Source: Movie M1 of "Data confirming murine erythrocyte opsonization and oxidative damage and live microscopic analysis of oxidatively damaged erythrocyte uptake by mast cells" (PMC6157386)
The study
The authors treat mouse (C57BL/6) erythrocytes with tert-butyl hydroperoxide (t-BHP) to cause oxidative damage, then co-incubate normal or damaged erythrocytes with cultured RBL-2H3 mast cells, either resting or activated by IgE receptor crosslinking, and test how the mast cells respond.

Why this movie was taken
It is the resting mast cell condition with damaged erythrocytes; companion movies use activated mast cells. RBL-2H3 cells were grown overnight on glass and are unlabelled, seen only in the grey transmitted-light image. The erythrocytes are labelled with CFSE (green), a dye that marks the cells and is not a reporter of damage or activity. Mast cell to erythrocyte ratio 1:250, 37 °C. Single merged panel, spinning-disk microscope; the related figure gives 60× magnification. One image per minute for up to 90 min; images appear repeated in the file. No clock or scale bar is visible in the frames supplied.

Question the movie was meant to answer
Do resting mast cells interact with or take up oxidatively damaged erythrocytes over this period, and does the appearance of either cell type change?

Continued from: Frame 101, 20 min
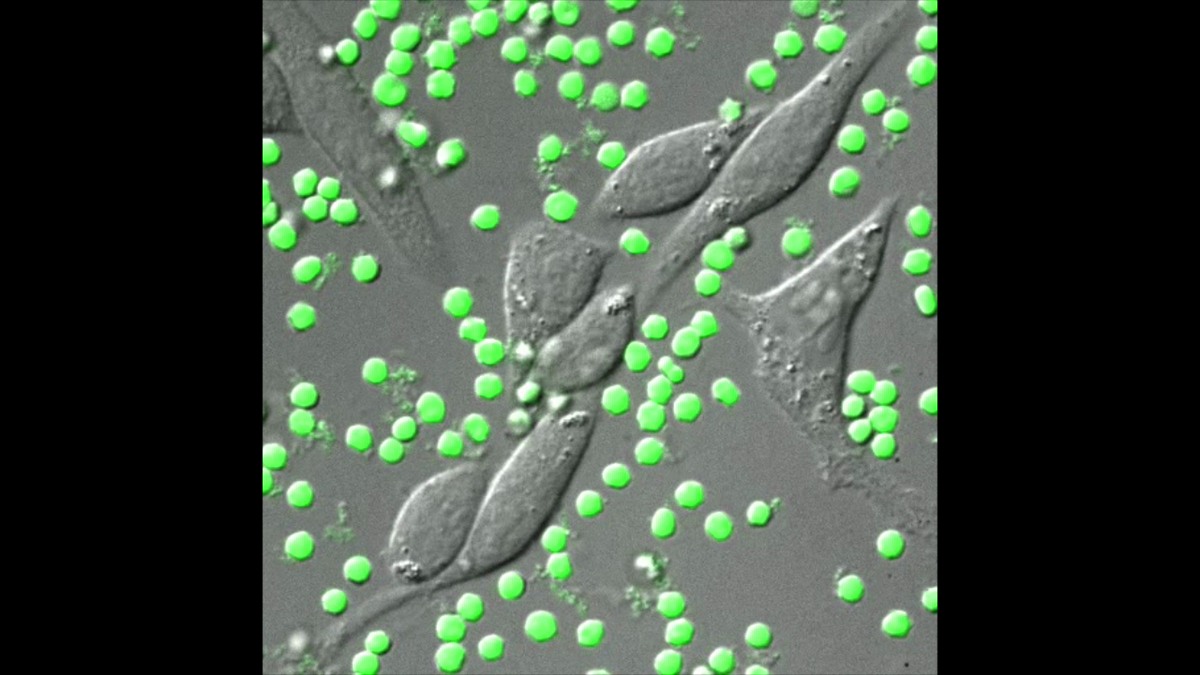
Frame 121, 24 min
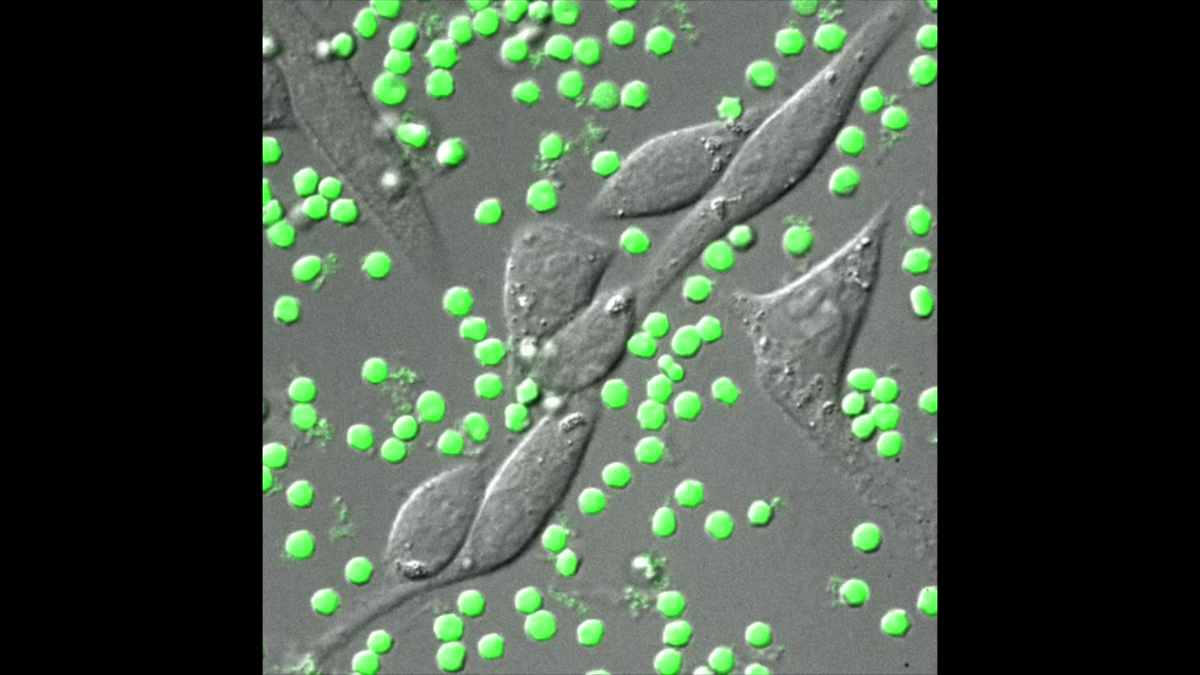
The damaged erythrocytes continue to settle and shift against the mast cells without clear engulfment. One of the two that paled below the central junction regains strong CFSE signal, and so does the star-shaped one in the upper pair's notch. Recovery of the signal rules against dye loss there and supports the height explanation I preferred at 20 min. The wedged erythrocyte, which carried some CFSE at the start, has now lost nearly all of it and lies inside the outline of the upper central mast cell, whose thin margin runs down past it. The cell has probably spread a lamella under it and lifted it out of the fluorescence plane; being covered or partly engulfed would look similar, and no cup is visible. The older pale bump on the smaller central cell remains beside it.

The triangular mast cell withdraws its arm tip a little and straightens the bowed edge, while the ragged membrane patch at its tail flattens into a fainter sheet. Ruffling there has probably subsided; whether the sheet still advances is unclear. The upper pair's inner process becomes broader and better defined, perhaps as cytoplasm moves into it. Granule clusters rearrange slightly but remain inside the cells, giving no sign of degranulation.

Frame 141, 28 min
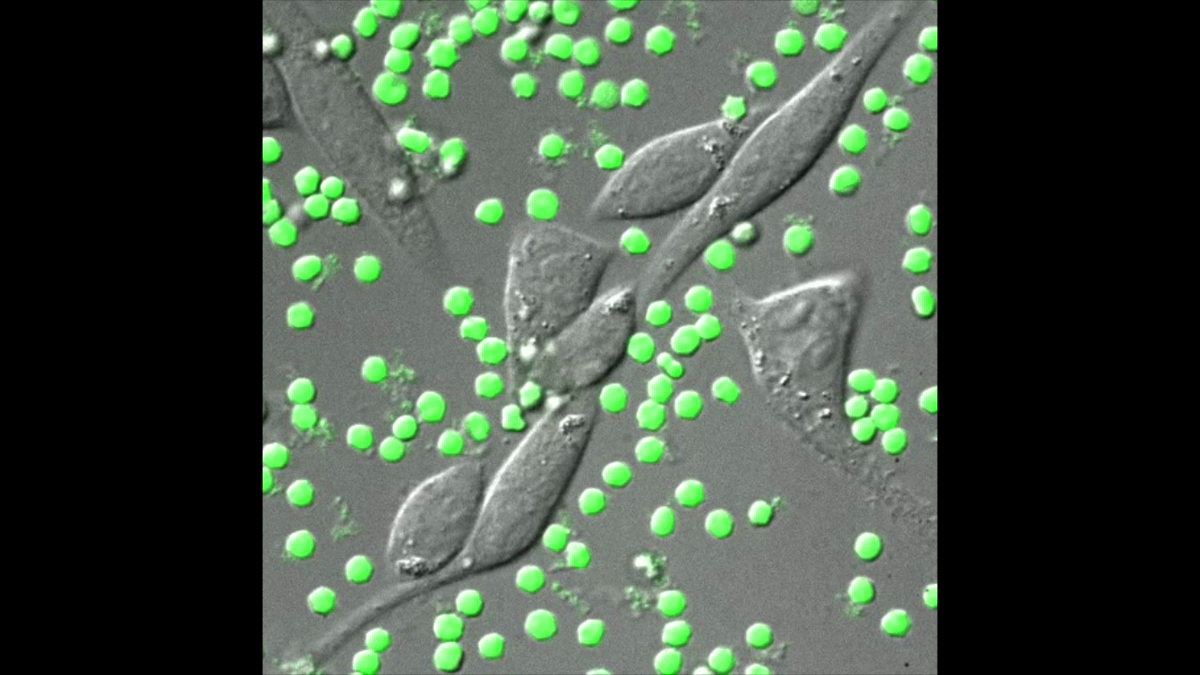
The triangular mast cell has let go at its rear. Its long arm recoils by roughly two erythrocyte diameters between two successive images, 24 and 26 min, and by less than one more by 28 min, leaving a blunt, thickened edge. After more than 20 minutes of slow change, such a jump fits adhesions resisting actomyosin tension until they give way. The arm's compartments are no longer distinct there, probably swept into the body, where the curved nuclear outlines now stand out more clearly. The ragged sheet at the tail persists but does not visibly surge forward, and no erythrocyte touches the arm to provoke its release.

One erythrocyte below the central junction pales and then regains strong CFSE signal, again fitting a change in height. Another beside the upper pair's process loses most of its signal but stays round; lifting from focus is likelier than lysis. The pale wedged erythrocyte stays put, with neither a cup nor widespread degranulation visible.

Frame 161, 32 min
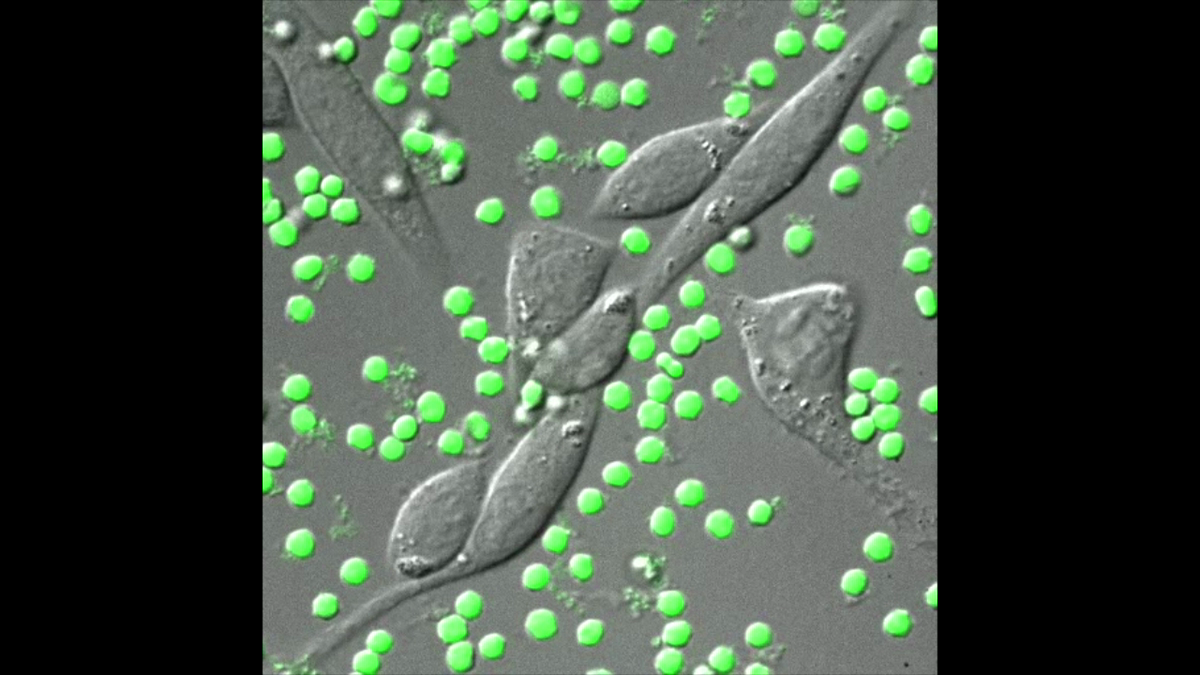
The triangular mast cell follows its rear release with slower rounding-up. The freed corner draws in a little further and becomes blunter, and small granules gather there, as expected if residual cortical tension pulls cytoplasm inward. Its ragged tail sheet shows no clear advance, so retraction is outpacing protrusion.

Below the central junction, the lower of two neighbouring erythrocytes keeps its CFSE signal at 30 min but is mostly pale at 32 min, as it shifts against its still-labelled upper neighbour. It probably tipped or rose out of focus, as others did reversibly, though lysis with dye loss is possible. The smaller central mast cell's lower edge now seems to reach farther over its neighbour, but a slight focus change could reveal it, and no cup encloses an erythrocyte.

The star-shaped erythrocyte in the upper pair's notch now looks round, so the stable crenation I favoured at 18 min is less certain; rotation or reversible shape change would fit. Beside it, the mast cell's granules string into a row but stay inside, giving no sign of degranulation.

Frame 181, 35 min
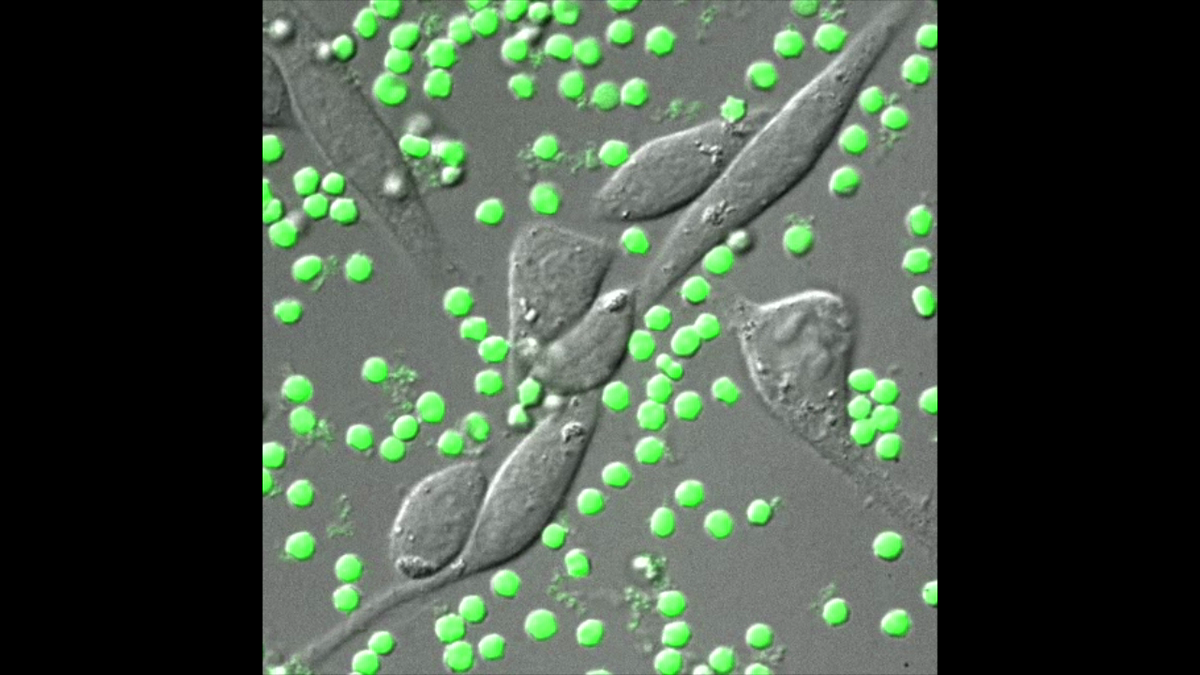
The triangular mast cell is settling after its rear release: its freed corner rounds off, its upper edge sinks slightly, and the large granules below its nucleus become smaller and more scattered toward the tail. Tension is probably relaxing as cytoplasm redistributes, though a slight focus change could alter how the granules look. The tail sheet shows no clear advance. In the lower pair, the smaller cell draws in its pointed tip, another modest edge retraction.

The lower of the two erythrocytes below the central junction regains part of its CFSE signal by 33 min and most of it by 35 min, which makes the lysis I left open at 32 min unlikely; tipping or lifting fits better. The one in the upper pair's notch turns star-shaped again, fitting rotation of a spiky cell or reversible crenation. Nearby CFSE-labelled shreds relocate, so they too are loose.

The wedged pale erythrocyte now shows as a dim, rounded outline inside the upper central mast cell's thin margin. It may have flattened or left focus; without enclosed CFSE or a visible cup, this is not evidence of uptake. Granule clusters remain inside the mast cells.

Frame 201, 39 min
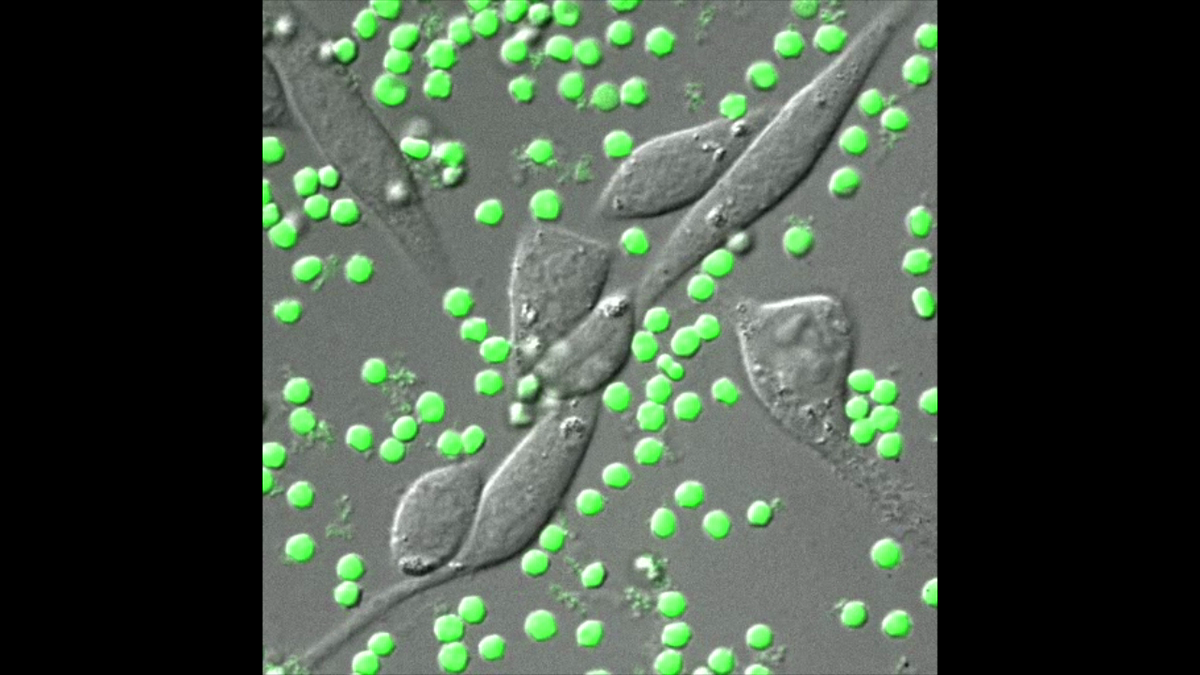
The mast cells remain quiet, apart from continued remodelling of the triangular one. Its upper edge flattens into a straighter, tauter line and its far corner squares off, while the ragged patch beyond its tail roughens, most clearly at 39 min. A ruffling lamella or membrane left by a retracting tail could both look like this. In the upper pair's smaller cell, the row of granules resolves into separate rounded vesicles that stay inside.

Below the central junction, both neighbouring erythrocytes lose CFSE signal over the interval but keep their outlines, the upper one only partly, and the lower one turns squarer. The lower one has dimmed and recovered before, so tilting or lifting is likelier than lysis, and neither is enclosed by a cup. The star-shaped erythrocyte in the upper pair's notch looks round again at 39 min; this repeated switching favours rotation of a spiky cell over lasting crenation followed by recovery.

Near the lower pair's smaller cell, an erythrocyte that had lain face-on tilts and narrows between 37 and 39 min and comes to rest against its neighbour. Another drifts up against the lower pair's edge, a contact without a visible mast cell response.

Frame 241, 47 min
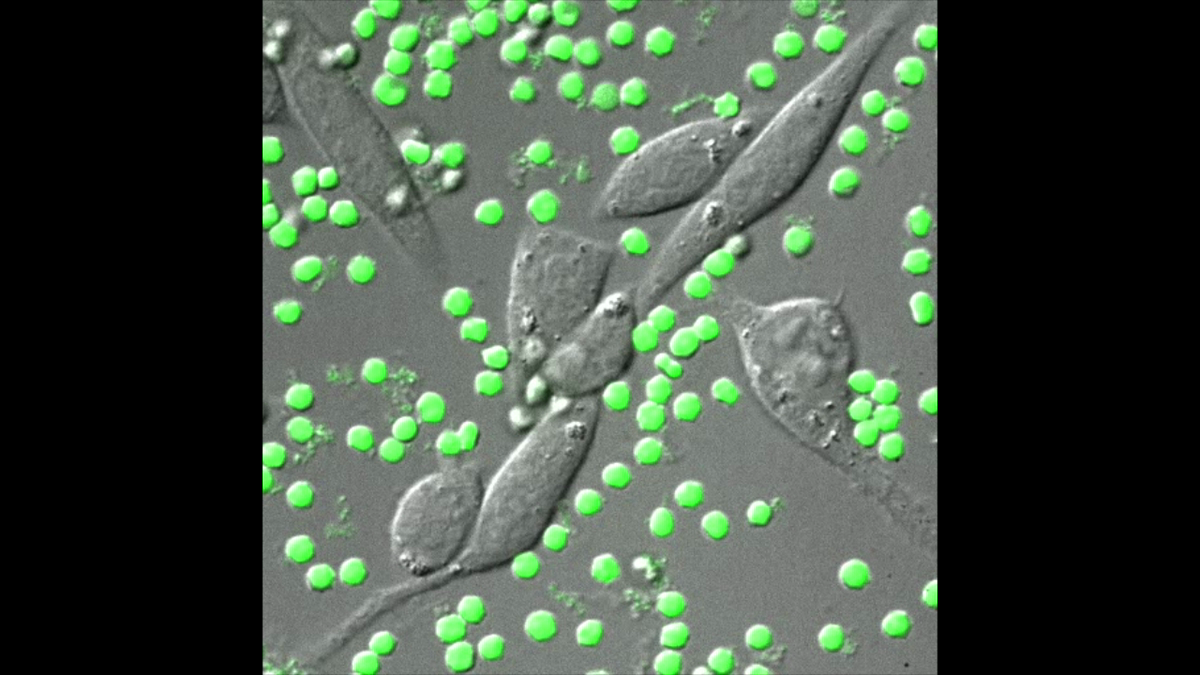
The smaller cell of the lower pair is now sending a thin lamella from its upper end, the tip it drew in around 35 min. A faint stub appears there by about 43 min and broadens to meet two labelled erythrocytes as the cell body rounds slightly. Local actin-driven spreading is the likely cause. The narrowed erythrocyte stays narrow, probably still tilted; no cup encloses either one, so this is contact rather than uptake, and chance direction remains possible.

The triangular mast cell is also probing: its near corner spreads a thin process, and a fine spike stands at its opposite corner from about 41 min, either a filopodium or a retraction fibre. The ragged patch beyond its tail thins, so the roughening at 39 min was not sustained.

At the central junction, the upper of the two neighbouring erythrocytes loses CFSE steadily from about 39 min, is mostly pale by 45 min and becomes elongated; the lower one brightens briefly at 45 min and fades again. The upper cell's slower, one-way dimming makes dye loss harder to dismiss, but a change of height still fits. The one in the upper pair's notch is star-shaped again. Mast cell granules stay inside.

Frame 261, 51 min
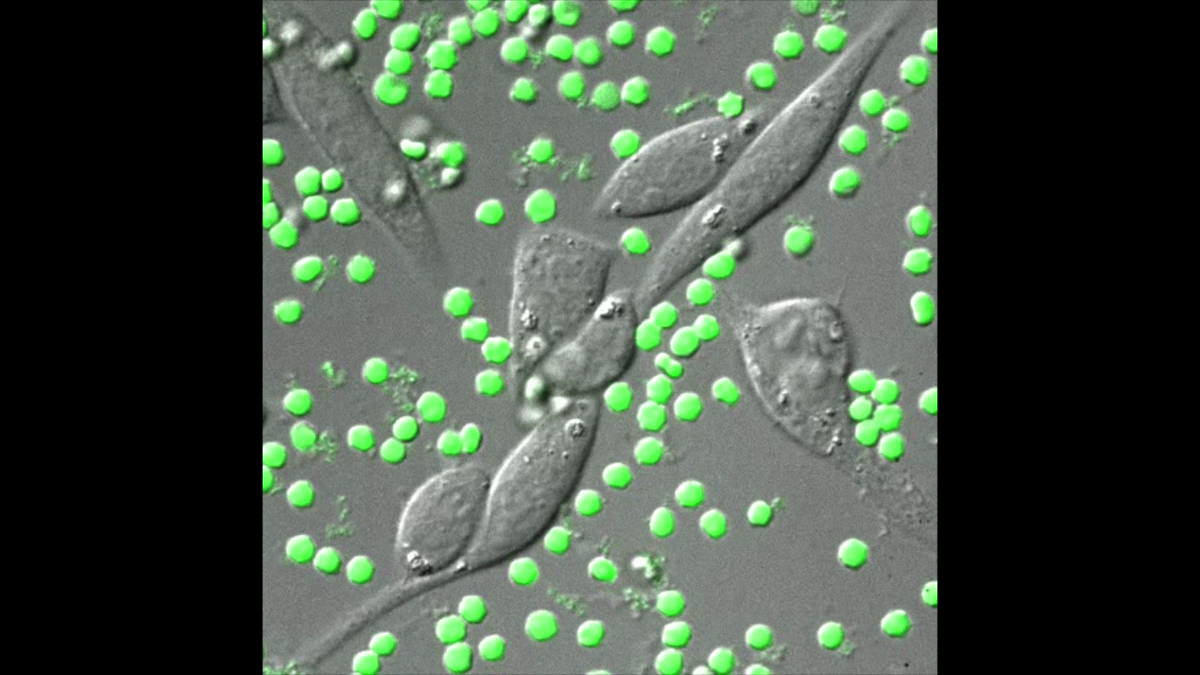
The smaller cell of the lower pair is easing off its probe: the thin lamella that had reached two labelled erythrocytes narrows and thins from about 49 min, leaving a smoother cell end, though a faint veil of membrane still bridges the gap. The erythrocytes stay where they were, neither dragged inward nor enclosed, so any adhesion was too weak to tow them or trigger a cup. This resembles an ordinary protrusion that failed to stabilise.

The triangular mast cell does the opposite at its tail, where a broad, ragged sheet becomes evident around 49 min and remains, while the thicker body ends more bluntly behind it. Renewed lamellar spreading is likely, though thick cytoplasm drawing back from adherent membrane could contribute.

At the central junction, the lower pale erythrocyte blurs and the wedged one, inside the upper central cell's outline, becomes a compact bright spot with a small dark centre. Because granules elsewhere sharpen at the same time, a small focus shift is likelier than internalisation. The granules remain inside the mast cells, with no sign of degranulation.

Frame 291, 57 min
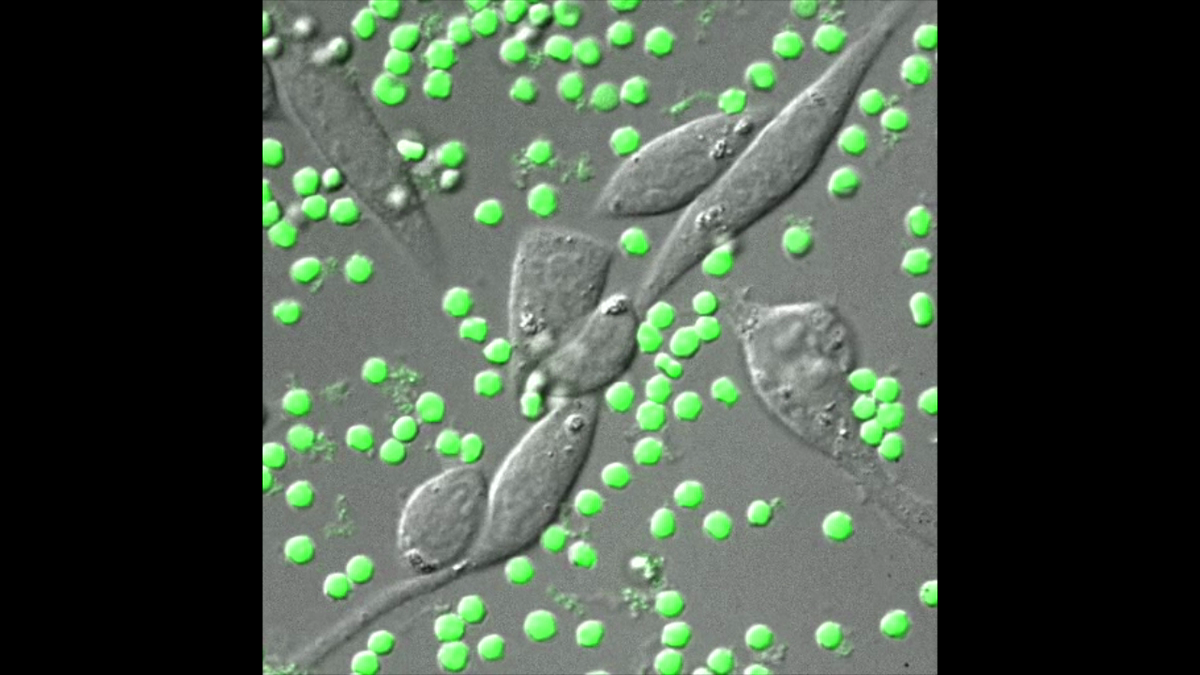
The triangular mast cell is now moving its thicker cytoplasm into the tail sheet. Its blunt lower end starts to taper around 53 min and soon grades smoothly into the tail, with granules spread along that slope. This supports real lamellar spreading at 51 min rather than only a body pulling back from adherent membrane. Contractile pressure probably drives the flow. The fine spike at its opposite corner grows fainter but has stood there for about 15 minutes, which suits a retraction fibre better than a brief filopodium.

At the central junction, the lower of the two neighbouring erythrocytes regains strong CFSE signal at 57 min after about ten minutes of paleness. That cell was tilted or lifted, not lysed. The elongated upper one does not recover, so height and dye loss both remain open for it. The wedged one loses its dark centre and blurs, as a focus effect would, giving no support for internalisation.

Beside the lower pair, the narrowed erythrocyte becomes rounder and shifts against the smaller mast cell's end, which fits tilting. No cup forms, and granule clusters stay inside.

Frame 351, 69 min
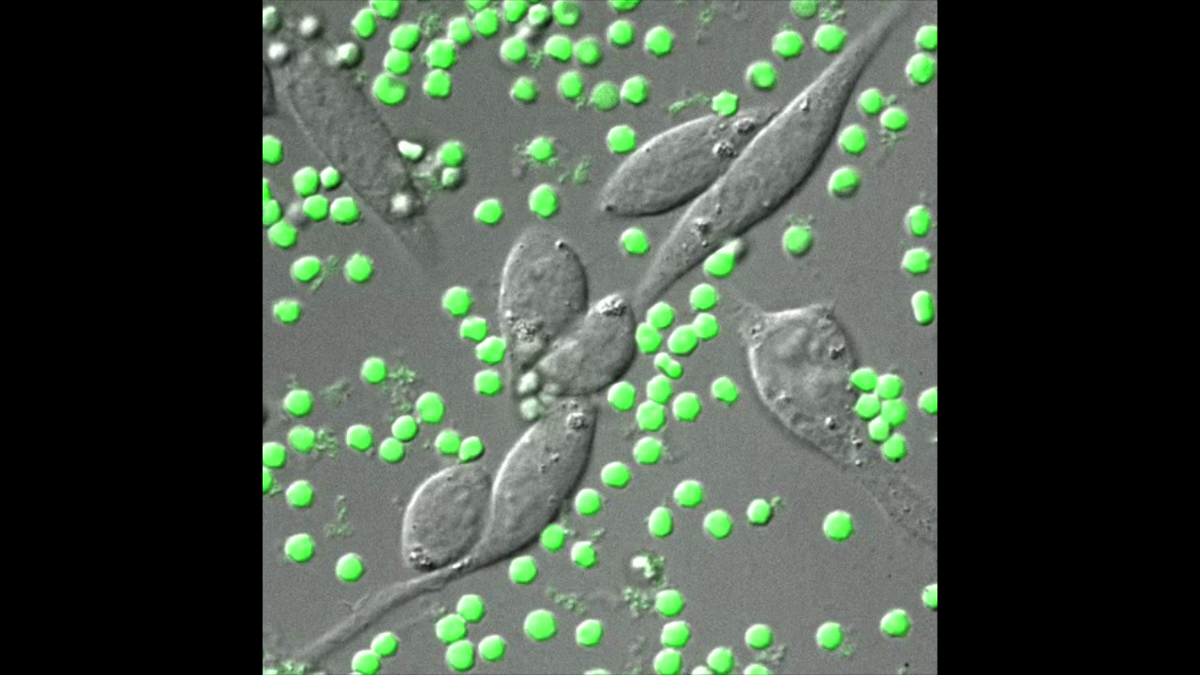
The upper central mast cell abruptly lets go of part of its footing. Its broad, square-cornered top holds until about 65 min, then by 67 min the corner facing the upper pair has pulled in and the cell has become a narrow oval. As with the triangular cell's recoil, this suggests that adhesions failed under actomyosin tension. No erythrocyte touches that corner, so erythrocyte contact is an unlikely trigger.

At the central junction, the lower of the two neighbouring erythrocytes loses most of its CFSE signal again by 61 min and joins the pale upper one in a tight group with the other pale bodies. By 67 min their outlines are crisp yet still only faintly labelled, so height alone explains the paleness less comfortably; partial lysis is possible. They crowd against the mast cell edges, but no closed cup shows.

The triangular cell's corner spike strengthens again, and the lower pair's long process grows a frayed fringe by 69 min, probably local membrane protrusion. Granules in the upper central cell spread into a looser cluster beside the wedged body but remain inside, giving no clear sign of degranulation.

